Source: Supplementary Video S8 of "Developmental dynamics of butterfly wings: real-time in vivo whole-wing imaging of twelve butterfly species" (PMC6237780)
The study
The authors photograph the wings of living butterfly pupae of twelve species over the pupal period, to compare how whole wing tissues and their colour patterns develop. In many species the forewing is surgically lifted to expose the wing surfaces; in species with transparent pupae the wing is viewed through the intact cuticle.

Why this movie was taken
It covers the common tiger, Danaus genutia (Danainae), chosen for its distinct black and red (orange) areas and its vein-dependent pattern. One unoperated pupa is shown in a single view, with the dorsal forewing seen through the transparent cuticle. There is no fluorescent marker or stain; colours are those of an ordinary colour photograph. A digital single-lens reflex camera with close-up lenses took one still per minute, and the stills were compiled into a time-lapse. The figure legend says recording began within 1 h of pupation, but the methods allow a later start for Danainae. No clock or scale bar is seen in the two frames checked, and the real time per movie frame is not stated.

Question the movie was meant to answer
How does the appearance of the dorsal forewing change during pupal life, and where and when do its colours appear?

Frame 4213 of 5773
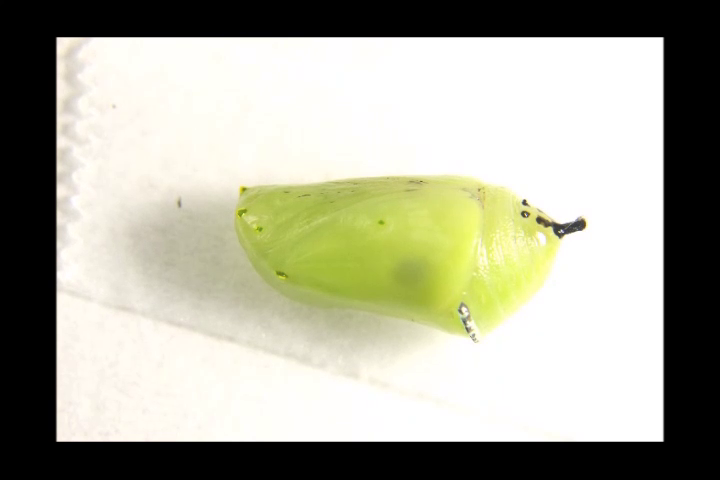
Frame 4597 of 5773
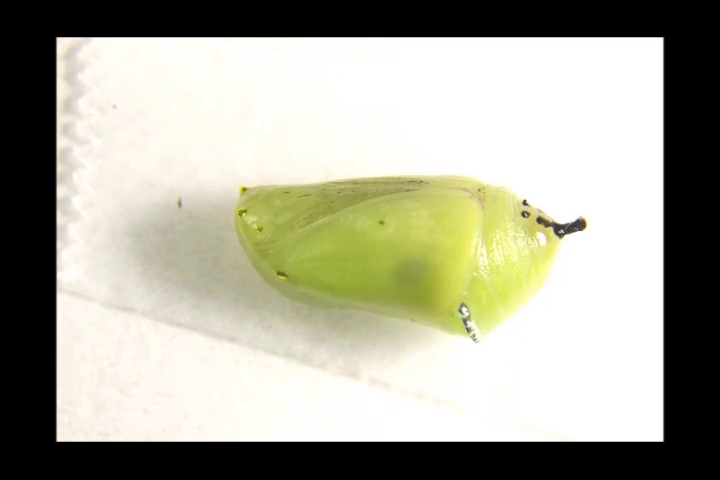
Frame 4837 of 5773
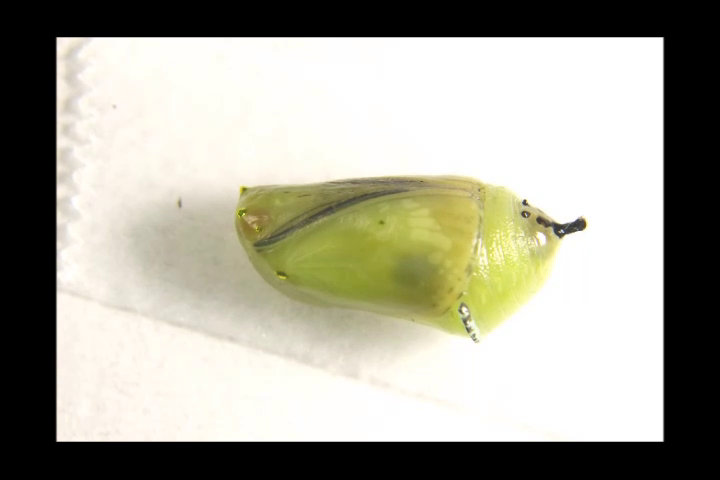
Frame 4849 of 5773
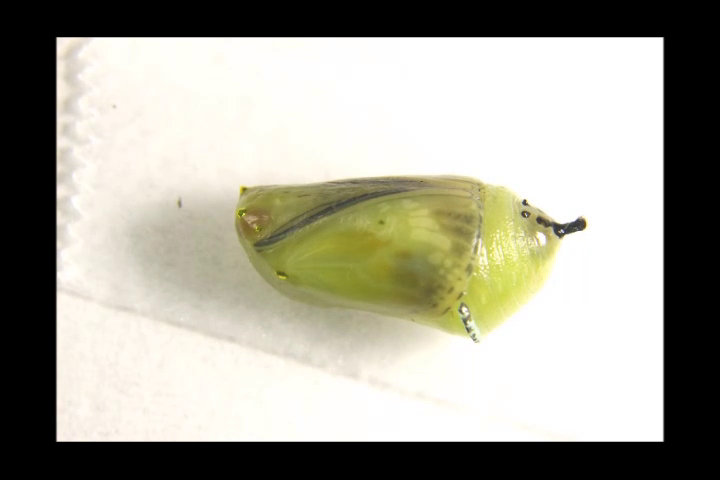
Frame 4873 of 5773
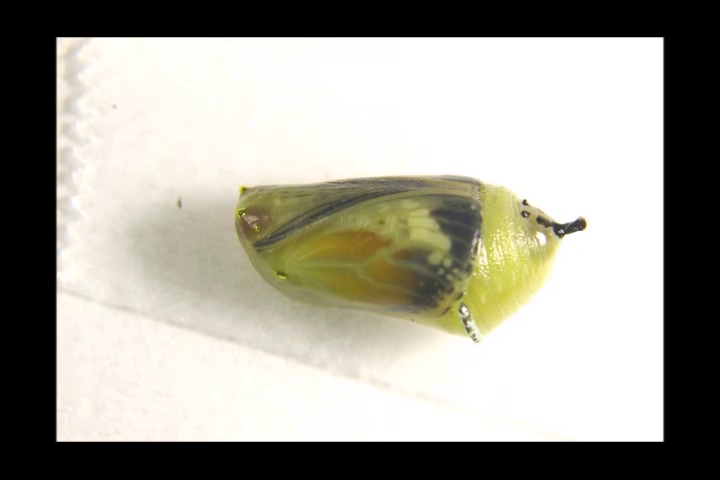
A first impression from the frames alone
An isolated deep patch darkens early, then holds almost steady for hundreds of frames before the forewing blackens. Seen: nothing distinct at 3958, a faint shade at 4123, a clear patch by 4213, then similar place and contrast through 4618. Forewing melanin becomes obvious only at 4837-4849. The soft edge suggests depth. Inference: this is probably a male's hindwing scent patch melanizing on its own schedule, uncoupled from the wing's general pigment phase. Known: male Danaus have such a patch. Rapid rise followed by a plateau looks like a completed local programme rather than slow general darkening. Injury or infection is not excluded.

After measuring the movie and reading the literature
Tiger butterfly's hidden dark spot colours first
In one filmed tiger butterfly pupa a round dark spot appears within a few hours beneath the forewing, about a day before that wing blackens; it is probably the male's scent patch on the hindwing, although this animal was not sexed and the authors' caption says such circles are not wing pigment.

Untested first: this pupa was not sexed, nothing was dissected, and the spot was not registered to hindwing veins. The scent-patch reading is an inference.

A common tiger pupa stays green and pale until its last day or so, then the forewing colours quickly. One thing happens earlier. A round grey spot appears beneath the cloudy forewing and then hardly changes. The measurement confirms it in the one pupa filmed (1 of 1). Against a ring of neighbouring wing, contrast is flat at 2 grey levels for a thousand frames, climbs between about 4095 and 4200, and sits at 29 +/- 0.6 from 4261 to 4701. As a ratio it grows slightly, so the plateau is near, not perfect. Forewing darkening is steepest near frame 4861. If frames are about 2 min apart, as the figure panels imply, the spot forms in about 2.4 h and leads forewing black by about a day.

Part of its footprint later becomes orange forewing, and the spot is hidden as forewing pigment arrives, so it is not the forewing's own black. A similar spot appears in 2 of 3 Danaus pupae. In the second, S7, it is there before forewing orange and black, behind a white forewing spot. The emerging S7 adult shows a folded orange hindwing with a large black, white-centred spot, as expected for a male. In these species the hindwing scent patch is male-only (PMC10889466). The third, S6, shows no spot by eye; its sex is unknown, and my scans there failed to separate it from the positives.

The male scent patch is the best explanation, about 0.8. Against it, the S8 adult's patch area is out of view, and the spot looks more distal than the basal-third position given for adults. A body organ seen through the wings is the main rival. Uncoupling is seen only relative to the forewing; the rest of the hindwing is hidden, and no mechanism was tested.

The source paper shows the spot. Figure 6c's caption says the vague black circles 'are not wing pigments but were often observed in this species'. The passages read do not time it or mention scent organs. The sighting is theirs; the timing, the S7 parallel and the proposed identity are additions, and the identity contradicts the caption. Searches found adult anatomy and Bicyclus genetics, but no scent-patch timing in Danaus pupae. Filming sexed pupae and dissecting hindwings when the spot appears would settle it: a spot in a female, or in body tissue, would refute it.

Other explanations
1. Body organ or gut content (testis, meconium) seen through the wings, about 0.11. For: soft edge; caption 'not wing pigments'; distal position. Against: onset within hours, then a fixed position; a similar patch in a D. chrysippus pupa whose adult had a hindwing spot. Not excluded in S8. 2. Ordinary hindwing black element present in both sexes, about 0.04. Against: a single large round patch; large white-centred spot in the S7 adult. Neither animal was sexed independently. 3. Lesion, infection or wound melanization, about 0.03. Against: caption says often observed in this species; similar patch in S7; both eclosed. 4. Forewing pigment or cuticle spot, about 0.01. Against: footprint becomes partly orange; cuticle spots are small and sharp. 5. Imaging artefact, under 0.01. Against: local, stable, in two movies.

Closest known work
Nearest: PMC10889466 (opened, passages): adult antennae and scent patches of D. chrysippus, D. genutia and D. plexippus; same organ and species, male-only; no pupal development in the passages returned. What is left as new: when the patch darkens relative to the forewing, in one pupa, and the proposed identity of the source paper's circles. PMC6237780 (opened, source): reports the circle but calls it not wing pigment. PMC7253200 (opened, passages): doublesex in male scent-organ development of Bicyclus, sex-specific patterning by about 28 h after pupation; different subfamily, no pigment timing seen. PMC6987309 (opened, passages): adult androconia as living tissue, no developmental timing seen. PMC7722536 (opened, passages): monarch patterns after heparin, no relevant timing seen. Boppre and Vane-Wright 1989 on Danainae androconia, cited in PMC6987309, was not available. Eight searches returned no paper timing scent-patch pigmentation in Danaus pupae; older or closed literature was not reachable.

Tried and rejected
Sexing the S8 adult from frame 5161: only black and white wing parts in view. Reading the pale dot inside the S7 patch as the scent patch's own white centre: rejected, it coincides with a forewing white spot (a check pictures). The S7 time trace in a check is discarded: its chosen centre (366,308) is off the visible patch, near (388,268); so S7 has no valid time trace. The S7 peak in a check (365,309) is off the patch for the same reason. Scans for absence in S6: a check peaked on the outline (21.6 rising to 49.6) and a check on the appendage edge (0.023 rising to 0.167, at or above the S8 plateau value 0.045 and the S7 value 0.063 in the later windows), so the measure does not separate S6 from the positives; absence rests on viewing. S11 gave 0.026 at the window edge, also not decisive; its pupa carries cuticle spots. Absence in S9 and S11 is weak: other genera, unknown sex.

